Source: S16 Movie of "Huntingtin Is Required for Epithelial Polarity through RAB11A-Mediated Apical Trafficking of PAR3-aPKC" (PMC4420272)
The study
The authors ask what HTT, the protein mutated in Huntington disease, does in epithelial polarity and lumen formation, using mouse mammary gland and 3-D cultures of MCF-10A and MDCK cells. RAB11A is a small GTPase that controls vesicle traffic from recycling endosomes.

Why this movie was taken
It belongs to a set comparing GFP-tagged RAB11A variants (wild-type, constitutively active Q70L, dominant-negative S22N) in control and HTT-depleted cysts. Here, MDCK cells (dog kidney line) stably expressing an shRNA against HTT (shHTT2) were transfected with RAB11A S22N-GFP, grown in Matrigel for 4 days and given FM4-64, a lipophilic dye that labels membranes and endocytic vesicles, for 30 min. One greyscale panel, presumably FM4-64. Spinning-disk confocal, maximum intensity projections of 50 planes (0.6 µm apart in the caption, 1 µm in the methods). Stacks were taken every 5 min for 2 h, but the file has only 4 frames, so their interval is uncertain. No clock or scale bar.

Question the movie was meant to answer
Where does the dye go over time in an HTT-depleted cyst expressing dominant-negative RAB11A, and how is the cyst organised?

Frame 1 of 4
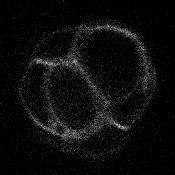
An MDCK cyst begins as one or a few cells in Matrigel and normally becomes a single epithelial layer around one fluid-filled lumen, basal surfaces outward and apical surfaces inward. In other MDCK work, RAB11A-positive vesicles carry apical proteins to the site where the lumen opens, and blocking this apical exocytosis gives several lumens [PMC4736046]. HTT has been linked to RAB11 activity, and S22N favours the inactive, GDP-bound form, so this cyst should be compromised in both respects. FM4-64 inserts into exposed membrane and enters cells mainly by endocytosis; the test is whether vesicles then carry it to an apical surface.

At this point the dye, if this panel is FM4-64, is strongest along short contacts between roughly five or six unequal compartments. Two contacts are about four times brighter than the free Matrigel-facing membrane, so lateral membranes, where two cell surfaces lie together, hold more dye than a single basal one. The control cyst of the same set also starts with dye mainly in lateral contacts, so this pattern is not yet a defect. No cluster of labelled vesicles stands out, though the weak signal could hide small endosomes.

Neighbours wrap a central compartment whose border can be followed all the way round, and a larger compartment lies off-centre beside it. Either could be an unlabelled lumen or a cell body; without an apical marker the dye cannot say which, and projection may overlay cells at different depths.

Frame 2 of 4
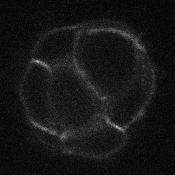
The cyst keeps its cell arrangement, and FM4-64 is still concentrated in contacts between cells rather than on the free basal surface or on an inner surface. Its brightest segments are short contacts running inward from the outer surface, at least three times brighter than the Matrigel-facing membrane, probably lateral membranes between neighbours. A bright contact near the base, which looked like outer surface before, has a fainter outline outside it, so another cell lies beneath. The bright arc over the larger off-centre compartment likewise sits inside a fainter outer membrane, so it is either a contact with a thin covering cell or an inner rim.

The free border of the central compartment is now faint, about as bright as the outer membrane facing it. In the control cyst of the same set, the apical rim is already about twice as bright as the outer surface by its second frame. That fits poor dye delivery to an apical membrane if this compartment is a lumen, as its enclosure by neighbours suggests, but the border could also be tilted or have shifted in depth, and a cell remains possible.

A small bright spot sits on the long contact between the two large compartments, where a faint partition met it earlier. It is probably a membrane junction, although an endosome cannot be excluded. No vesicle cluster is evident inside the cells.

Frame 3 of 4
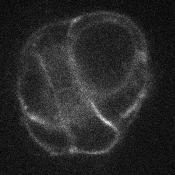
The cyst's cells now meet in a different arrangement, while FM4-64 remains strongest in cell-cell contacts. The bright contact near the base of the larger compartment is longer and runs farther inward, the two basal cells are both clearly outlined, and the outer surface bulges around the larger compartment. The outline has shifted only slightly and turned by a few degrees at most, so the cyst has not spun far in the plane of view; a tilt, a change in imaged depth or a real shift of cells could each give the new pattern.

The central compartment is now hazy and crossed by faint borders, which makes it harder to read as a lumen here. Its interior signal has risen about fourfold while the interiors of most neighbours have roughly doubled. The haze could be internalised dye, but without distinct vesicles, membranes lying flat to the view are as likely. The larger compartment is now a rounder dark space, and its inner rim has become about as weak as the outer membrane that covers it. It could be an off-centre lumen beneath a flattened cell, or simply a cell; the weak rim shows no strong apical dye delivery, consistent with impaired recycling but not proof of it.

A bright patch fills the narrow gap between that rim and the outer membrane. A short contact between covering cells would explain it, though a group of endosomes is possible.

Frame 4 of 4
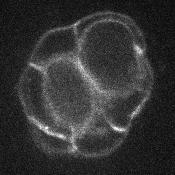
The cyst now looks like a shell of small cells around two separate enclosed spaces, rather than a monolayer around one lumen. Five peripheral compartments are outlined; most border the central space, whose rim is again nearly continuous, while one is tucked beneath a neighbour. Short lateral membranes run from the central rim to the outer surface, which revives the lumen reading. The larger off-centre space has a clear inner rim with a thin gap beneath the outer membrane, as if a flattened cell lined it, and the bright patch in that gap now looks like a short contact between two such cells. Two lumens would fit misplaced apical surfaces, but only a single broad band divides the spaces, with no cell body resolved in it, so one or both could be cells or a large vacuole.

FM4-64 has become stronger on the inner rims. Since the second frame, the free side of the central rim has risen about threefold while the outer membrane facing it has doubled, so some dye may have reached an apical membrane, although a depth change could also have revealed it. The free central rim is about one and a half times as bright as the outer membrane, and the free rim of the larger space about 1.3 times. In the same set, the apical rim is about four times brighter than the outer surface by the last frame, both in the control cyst and in the HTT-depleted cyst given active RAB11A. Short cell-cell contacts and the band between the spaces hold most dye here. Weak apical delivery is therefore likely if these rims are apical, but this movie carries no marker to show that.

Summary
An MDCK cyst builds a lumen when recycling endosomes, helped by RAB11A, deliver apical membrane to a shared site. Here HTT is depleted and RAB11A is presumably held inactive by S22N. FM4-64, if that is the panel shown, enters exposed membrane and reports where membrane traffic takes it. The frames carry no clock; their spacing within the 2 h recording is unknown.

In frames 1 and 2, dye was brightest in short cell-cell contacts, around a few cells and two large dark spaces; the free outer surface was several times fainter. In frame 3 the contacts blurred and shifted, the central space turned hazy, and the outer surface bulged over the larger off-centre space, whose rim had weakened. In frame 4 the cells returned to nearly the position and orientation of frames 1 and 2, and both spaces had clear rims. That return makes a passing tilt or depth change likelier than cell rearrangement in frame 3, and suggests both spaces were there from the start. Signal rose from frame 2 to frame 4, more on the free central rim (about threefold) than on the outer membrane (about twofold), but contacts stayed among the brightest structures.

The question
Partly answered. Dye stays mainly in lateral contacts, with only a modest late gain on rims that may be apical. By frame 4 the free rims are about 1.3 to 1.5 times as bright as the outer membrane. In other movies of the set, that ratio climbs from below 1 to about 4 in a control cyst, and likewise in an HTT-depleted cyst given active RAB11A (Q70L). Delivery therefore looks reduced rather than absent, with one cyst per condition and unmatched imaging. The organisation is cells around a central space beside a second large off-centre space. This fits a multi-lumen cyst, as reported when apical exocytosis is blocked [PMC4736046], but either space could be a cell or vacuole without apical and nuclear markers. The control cyst with S22N also shows several large spaces and dye mainly in contacts, so the effect of S22N cannot be separated from HTT loss here.

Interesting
1. The larger off-centre space has an inner rim separated from the outer membrane, clearest in frame 4 and already suggested in frame 2. It is probably lined on that side by a flattened cell, but no cell body is resolved between it and the central space, so a large vacuole or a cell is also possible. Confidence is low. Podocalyxin, ZO-1 and nuclear staining in full stacks would separate these.

2. A bright patch sits in the gap between that rim and the outer membrane in frames 3 and 4. It most resembles a short lateral contact between two flattened cells, like the bright contacts elsewhere; stalled endosomes are the alternative. The cyst with HTT depletion alone shows compact bright spots inside cells, and nothing as distinct appears here. Confidence is low. Faster imaging with RAB11A-GFP and a junction marker would test it.

3. Dye is uneven, and its brightest segments are contacts: even one that seemed to be outer surface near the base has a fainter membrane outside it. This is moderately clear. Two apposed membranes explain part of the brightness, but these contacts are often more than twice as bright as the outer membrane, so edge-on viewing, folding or true enrichment may add to it. A uniform membrane-anchored reporter, compared with FM4-64 in 3-D, would tell.

